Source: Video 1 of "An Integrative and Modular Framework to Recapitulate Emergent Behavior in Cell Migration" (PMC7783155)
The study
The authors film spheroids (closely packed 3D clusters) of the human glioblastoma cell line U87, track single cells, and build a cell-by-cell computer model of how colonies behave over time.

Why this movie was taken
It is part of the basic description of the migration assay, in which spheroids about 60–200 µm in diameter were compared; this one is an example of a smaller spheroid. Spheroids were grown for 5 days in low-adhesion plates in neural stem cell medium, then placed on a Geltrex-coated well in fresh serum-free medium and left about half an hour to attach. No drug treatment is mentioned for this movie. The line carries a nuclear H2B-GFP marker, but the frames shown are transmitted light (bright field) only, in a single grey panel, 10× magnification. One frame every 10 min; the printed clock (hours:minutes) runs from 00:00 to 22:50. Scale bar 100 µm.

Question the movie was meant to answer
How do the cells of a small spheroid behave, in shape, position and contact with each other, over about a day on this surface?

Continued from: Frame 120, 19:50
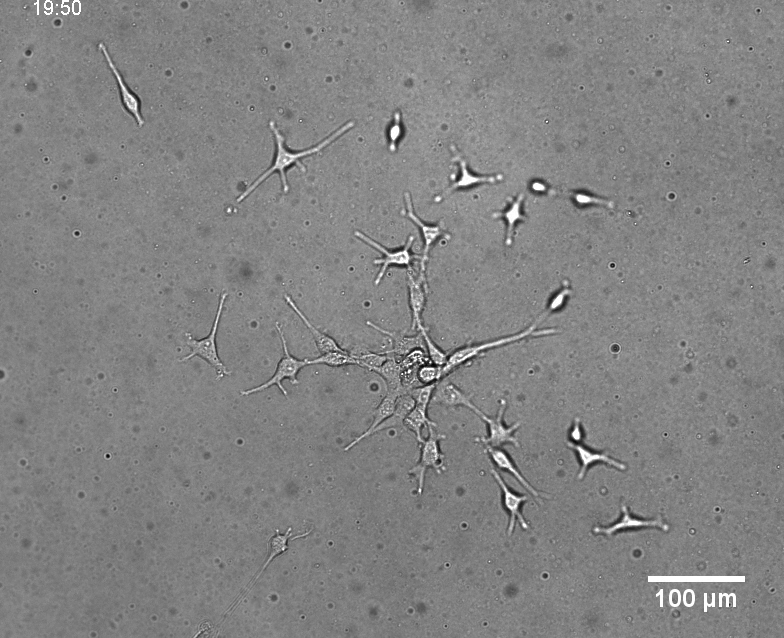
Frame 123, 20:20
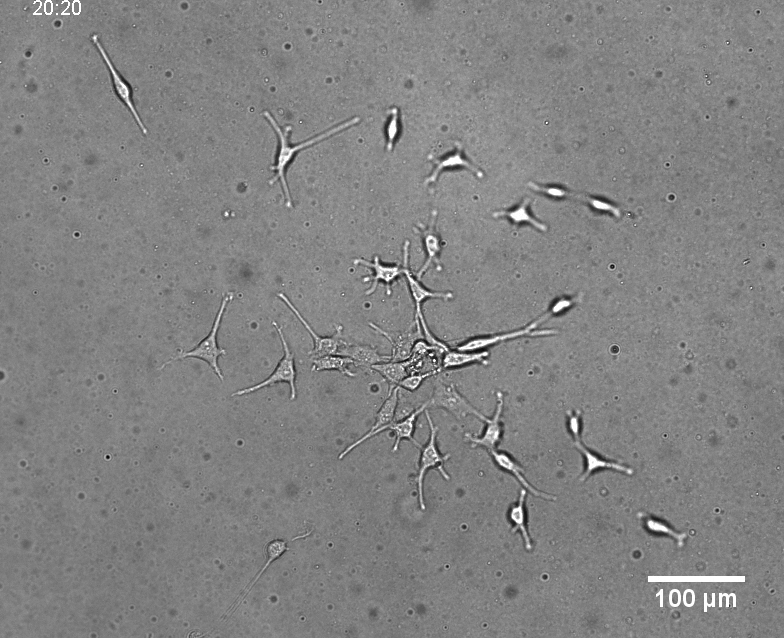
The core is still feeding cells outward: its bright-rimmed round cell polarised, drew out beside the right-hand long process by 20:10, and by 20:20 was a blunt-fronted body reaching about 40 µm from the core. Only one cell emerged, so delayed spreading fits better than division. It may be using its neighbour as a track, or simply entering open matrix.

Below it, a core cell lost its link to the cells underneath between 20:10 and 20:20 and swung flat against the core, opening bare matrix. The left star-shaped cell parted from its neighbour by 20:10, and that neighbour turned ragged-edged.

The upper-left star-shaped cell dropped its long lower arm by 20:00, then lengthened another, again suggesting that losing one arm frees others to grow. The detached lower-right cell withdrew its inner end and collapsed outward by 20:10, so its spread state was temporary. The outer pair shifted about 20 µm outward, still linked.

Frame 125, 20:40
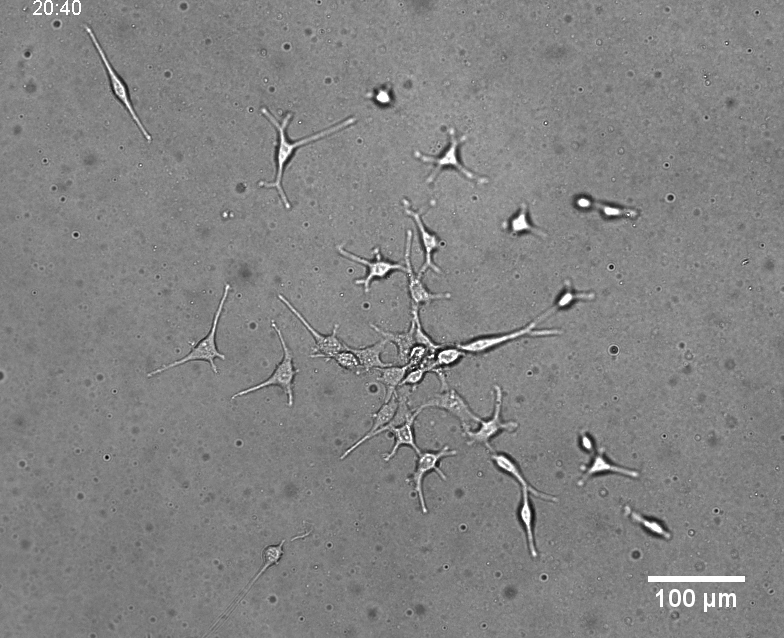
Outward movement is being undone wherever a cell's front loses its grip. The cell I said had emerged from the core withdrew its blunt front by about 25 µm by 20:30 and is again a compact, bright-rimmed body at the core edge, so 20:20 showed a reversible excursion, not a departure.

In the upper region, the three-armed cell reached the linked pair's inner cell at 20:30. By 20:40 they had parted: the three-armed cell was compact, and its contact had jumped about 35 µm toward its outer partner and rounded up. Probably tension pulled it along its surviving link as its adhesions failed, though contact-induced retraction would fit too. The topmost spindle balled up without visible contact and moved outward, so touch is not required.

Elsewhere cells re-extend: the detached lower-right cell now has a process toward the colony, reversing its polarity, and the lower chain's front cell stretches along its neighbour's process. The departed leader's partner shortened toward it, still close.

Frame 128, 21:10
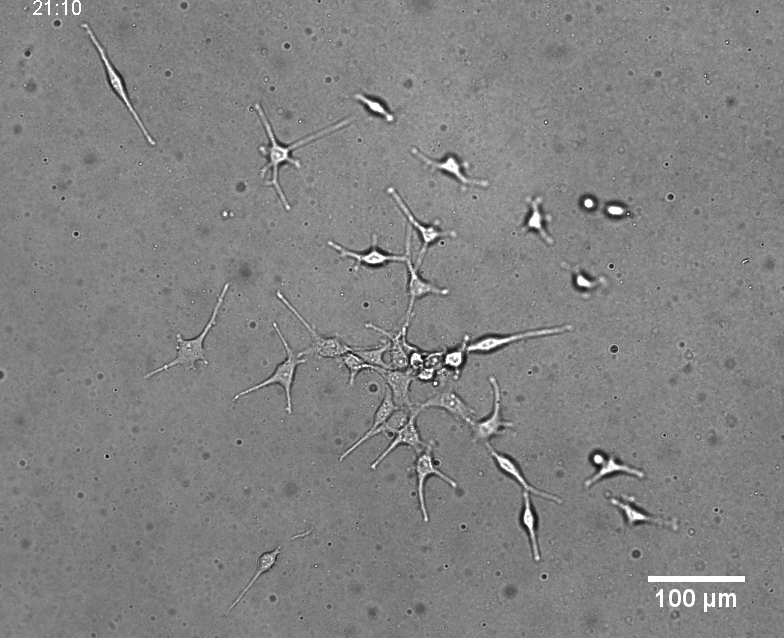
Weak outer grips keep failing while core and left-hand cells hold or remake their contacts. The thin tether between the right-hand long process and its outermost cell was still present at 20:50 and gone by 21:00. The freed cell moved outward, about 20 µm in all, as a compact body, while the forked process became one straight arm. Opposing traction probably snapped the tether.

The outer linked pair lost its long outer arm by 20:50, and both cells are now compact with a narrow gap between them. The departed leader's partner has rounded against it, so that contact outlasted the partner's hold on the matrix. Several core cells also rounded; lost matrix or neighbour grip fits, and I see no furrow.

Recovery runs alongside. The topmost spindle re-spread to about 40 µm, and the detached lower-right cell's body moved roughly 20 µm along its colony-facing process while regrowing an outward arm. The left star-shaped cell regained its neighbour by 21:00.

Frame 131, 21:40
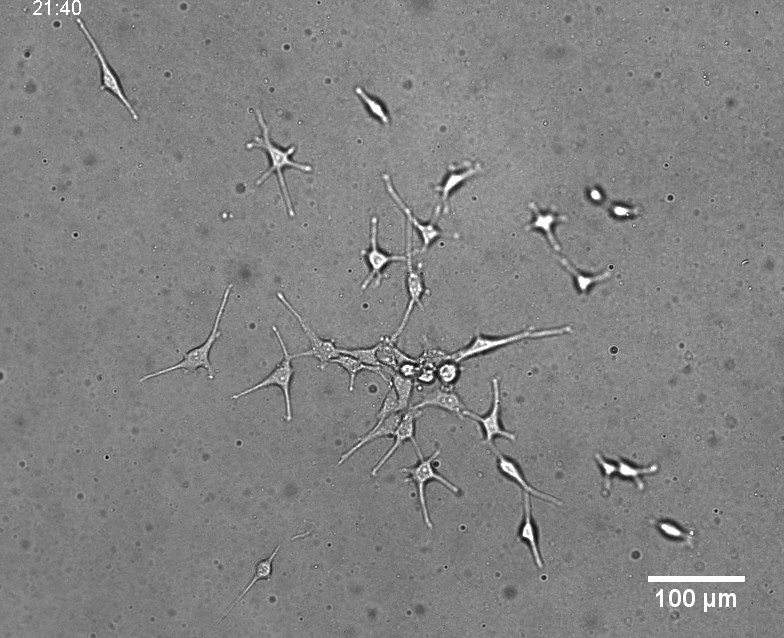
Cells at the outer edge are re-spreading and probing for neighbours after the recent run of grip failures, so most of those collapses were temporary. On the right, the compacted former three-armed cell put out short arms, and by 21:30 one appears to meet a process from the cell freed from the right-hand tether. The departed leader's rounded partner flattened beside it by 21:30 and grew arms, consistent with a contact that keeps a cell close while its matrix adhesions rebuild.

Other cells trade arms. The upper-left star-shaped cell's 80–90 µm arm shrank stepwise while others grew or straightened. The far upper-left spindle withdrew about 30 µm of tail behind a stable tip, suggesting rear release. Between 21:30 and 21:40 the cell below the topmost spindle swung an arm down to the upper file.

The detached lower-right cell lost its colony-facing process and its body collapsed about 35 µm outward by 21:30, so its reversal failed. One core cell became smoothly round; mitotic rounding or detachment would fit, but no furrow shows.

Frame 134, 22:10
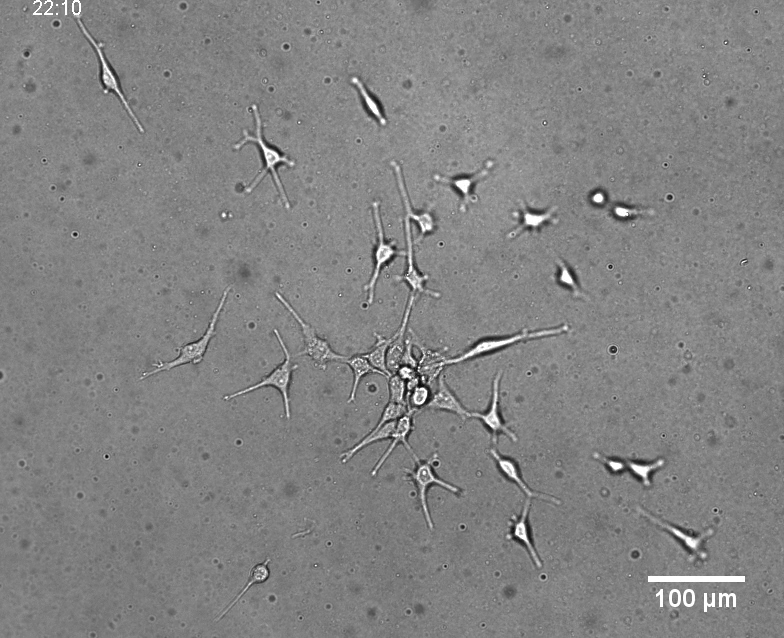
The colony keeps trading tension-bearing links for new arms, with cells rebuilding their grip after contacts fail. On the right, the two cells that had just met stayed joined by a long, thin strand at 21:50, while the tethered cell lost its outer arm. By 22:00 the strand was gone, leaving its partner with short arms all round. This fits a loss of dominant tension, although direct contact-induced retraction remains possible. Likewise, the cell below the topmost spindle lost its arm to the upper file by 22:00, became compact, then put out three arms.

The detached lower-right cell put a process back toward the colony by 21:50. Its tip then held nearly still while the body moved outward, drawing the process out to about 65 µm, so by 22:10 it works as a trailing tail and its length does not predict the cell's direction.

In the core, the round cell travelled about 40 µm across the core margin without flattening. Pulling neighbours may be carrying it; steady displacement and the absence of a furrow give no support for division. The cell below it fanned out to touch the core again.

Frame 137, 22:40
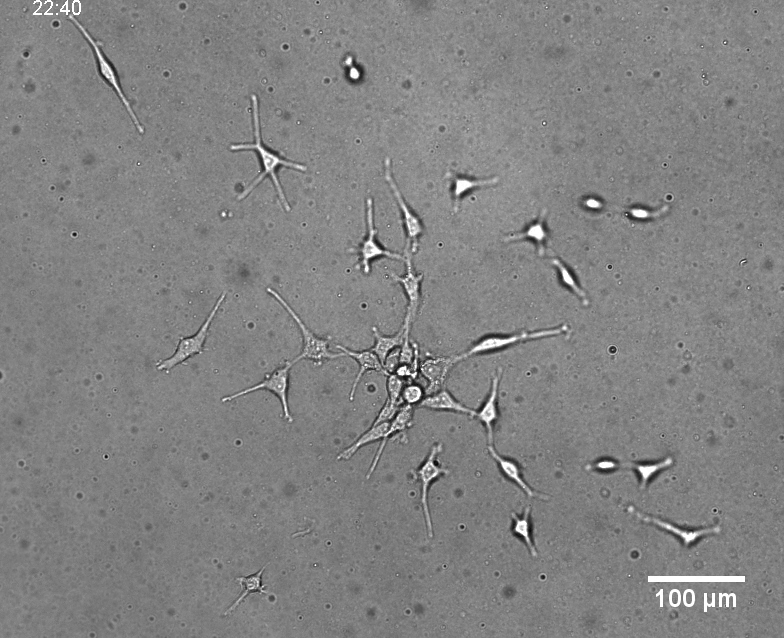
Tension in the colony is being rerouted rather than steadily lost: as one link or arm fails, a neighbouring contact often takes over. In the lower chain, the bottom cell lost its bridge by 22:30 and compacted, while the cell at the chain's top dropped its side arm and joined the spindle below. Beside the upper file, a cell dropped its long outer-to-inner arm's core-facing half by 22:40 but kept its sideways contact with the file. The cell below the core lost its thread to the core by then and narrowed. These patterns fit contraction unloading at the weakest adhesion, though I cannot see force.

Outer cells behave similarly without neighbours: the topmost spindle balled up within ten minutes, and the lower-left single cell exchanged much of its tail for short arms. Conversely, the formerly tethered right-hand cell elongated and nearly meets its old partner again.

The round core cell moved only about 10 µm and became more circular; no furrow shows, so mitotic rounding remains unproven.

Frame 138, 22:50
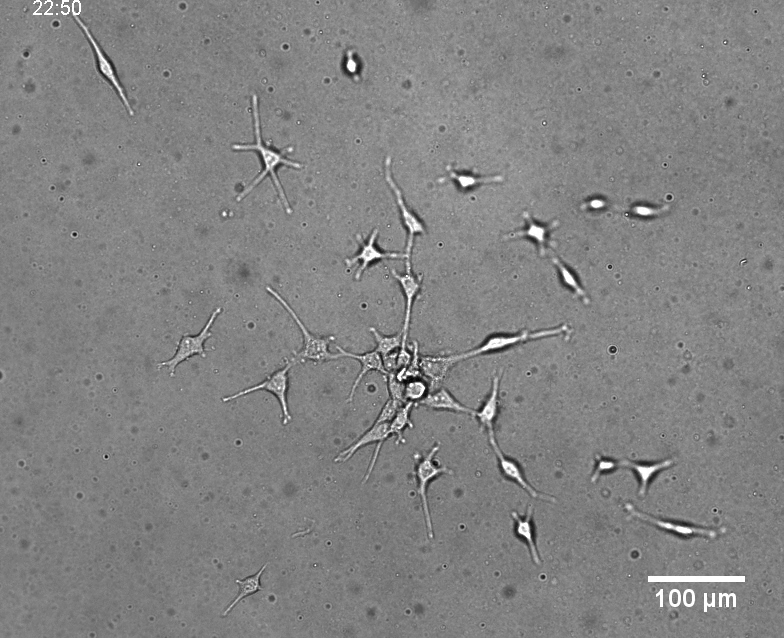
The colony ends the recording still reorganising, with release of one adhesion again letting other arms grow or straighten. Beside the upper file, the star-shaped cell's outer arm fell from about 50 to 25 µm in ten minutes and short arms now ring its body, while its contact with the file held. The file itself narrowed into a straight strand, suggesting it bears tension.

The detached lower-right cell lost its bend and became a straight spindle, and the far upper-left spindle withdrew about 20 µm of tail, consistent with local adhesions letting go. Meanwhile, the departed leader's compact partner put out arms beside it, so it is regaining its grip. The round core cell barely moved and shows no furrow, so its rounding remains unexplained.

Over the day, the small spheroid has opened into singles, pairs and a remnant core network, probably through traction against matrix outcompeting repeatedly rebuilt cell contacts. Division contributed little that I could see: the one probable case was in the core at about 14:10.

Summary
Migration out of the spheroid appears to depend on a changing balance between cells' grip on the matrix and their hold on each other. At 00:00 rim cells were already extending flattened processes from a rounded core 65–70 µm across. By 02:30 leaders had pulled their bodies outward, and by 03:30 followers were moving along or behind them in short files. The core opened into a branched network by 06:30. From about 09:30 files split into groups, although cells often rebuilt contacts, and by about 14:00 the left chain had mostly become spread single cells. After 16:00 many bridges failed; freed cells recoiled or balled up, then often re-spread, and contacts passed between neighbours. By 22:50 singles and pairs surrounded a small connected core, with the farthest visible cell roughly 450 µm away. Myosin tension acting against integrin adhesions and cell contacts would explain this, but no force or molecule was measured. One core cell probably divided at about 14:10; other rounded cells showed no convincing division, so spreading here is mainly migration.

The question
Over about a day, the cells change from rounded and packed (00:00) to elongated, forked or star-shaped (12:30–22:50), with repeated temporary rounding (13:00, 20:40). They disperse mainly outward, first in contacting files and later as singles and pairs, although individual cells reverse. Contacts stretch, break and re-form, and a connected remnant persists at 22:50.

The movie answers the descriptive question clearly for this spheroid, but only partly for small spheroids generally. There is one example and no size comparison here. Overlapping core cells cannot be followed individually in bright field, some cells leave the field, and touching outlines do not prove adhesive junctions.

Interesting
1. Flank differences: by 18:30 many upper and right cells are compact and bright, while left cells are flatter and collapse less often. Uneven matrix grip could explain the shapes, but the brightness is unreliable: the cell-free surface is less sharp on the left than on the right and sharpens there during the movie, so focus is uneven. Confidence: low to moderate for shape, low for brightness. Test with labelled laminin, focus stacks and rotated wells.

2. Arm competition: when one long arm or link shortens, others often grow, as in the upper-left star-shaped cell (20:40) and the star-shaped cell beside the upper file (22:50). Tension in a dominant arm may suppress other protrusions. Confidence: moderate for the pattern, low for the mechanism. Sever single arms by laser while imaging actin, with and without myosin inhibition.

3. Reversible rounding: the detached lower-right cell repeatedly balled up and re-spread from 13:00 onward, even without visible neighbours, and its longest process could be a trailing tail (22:10). Only the core cell that rounded at 13:40 was followed by two smaller round bodies (14:10). Cycles of adhesion failure and rebuilding could explain most rounding, with mitosis the exception. Confidence: high for the behaviour, moderate for the division, low for the cause. Image paxillin with traction-force microscopy across Geltrex doses, and track H2B-GFP nuclei to separate mitotic from adhesive rounding.

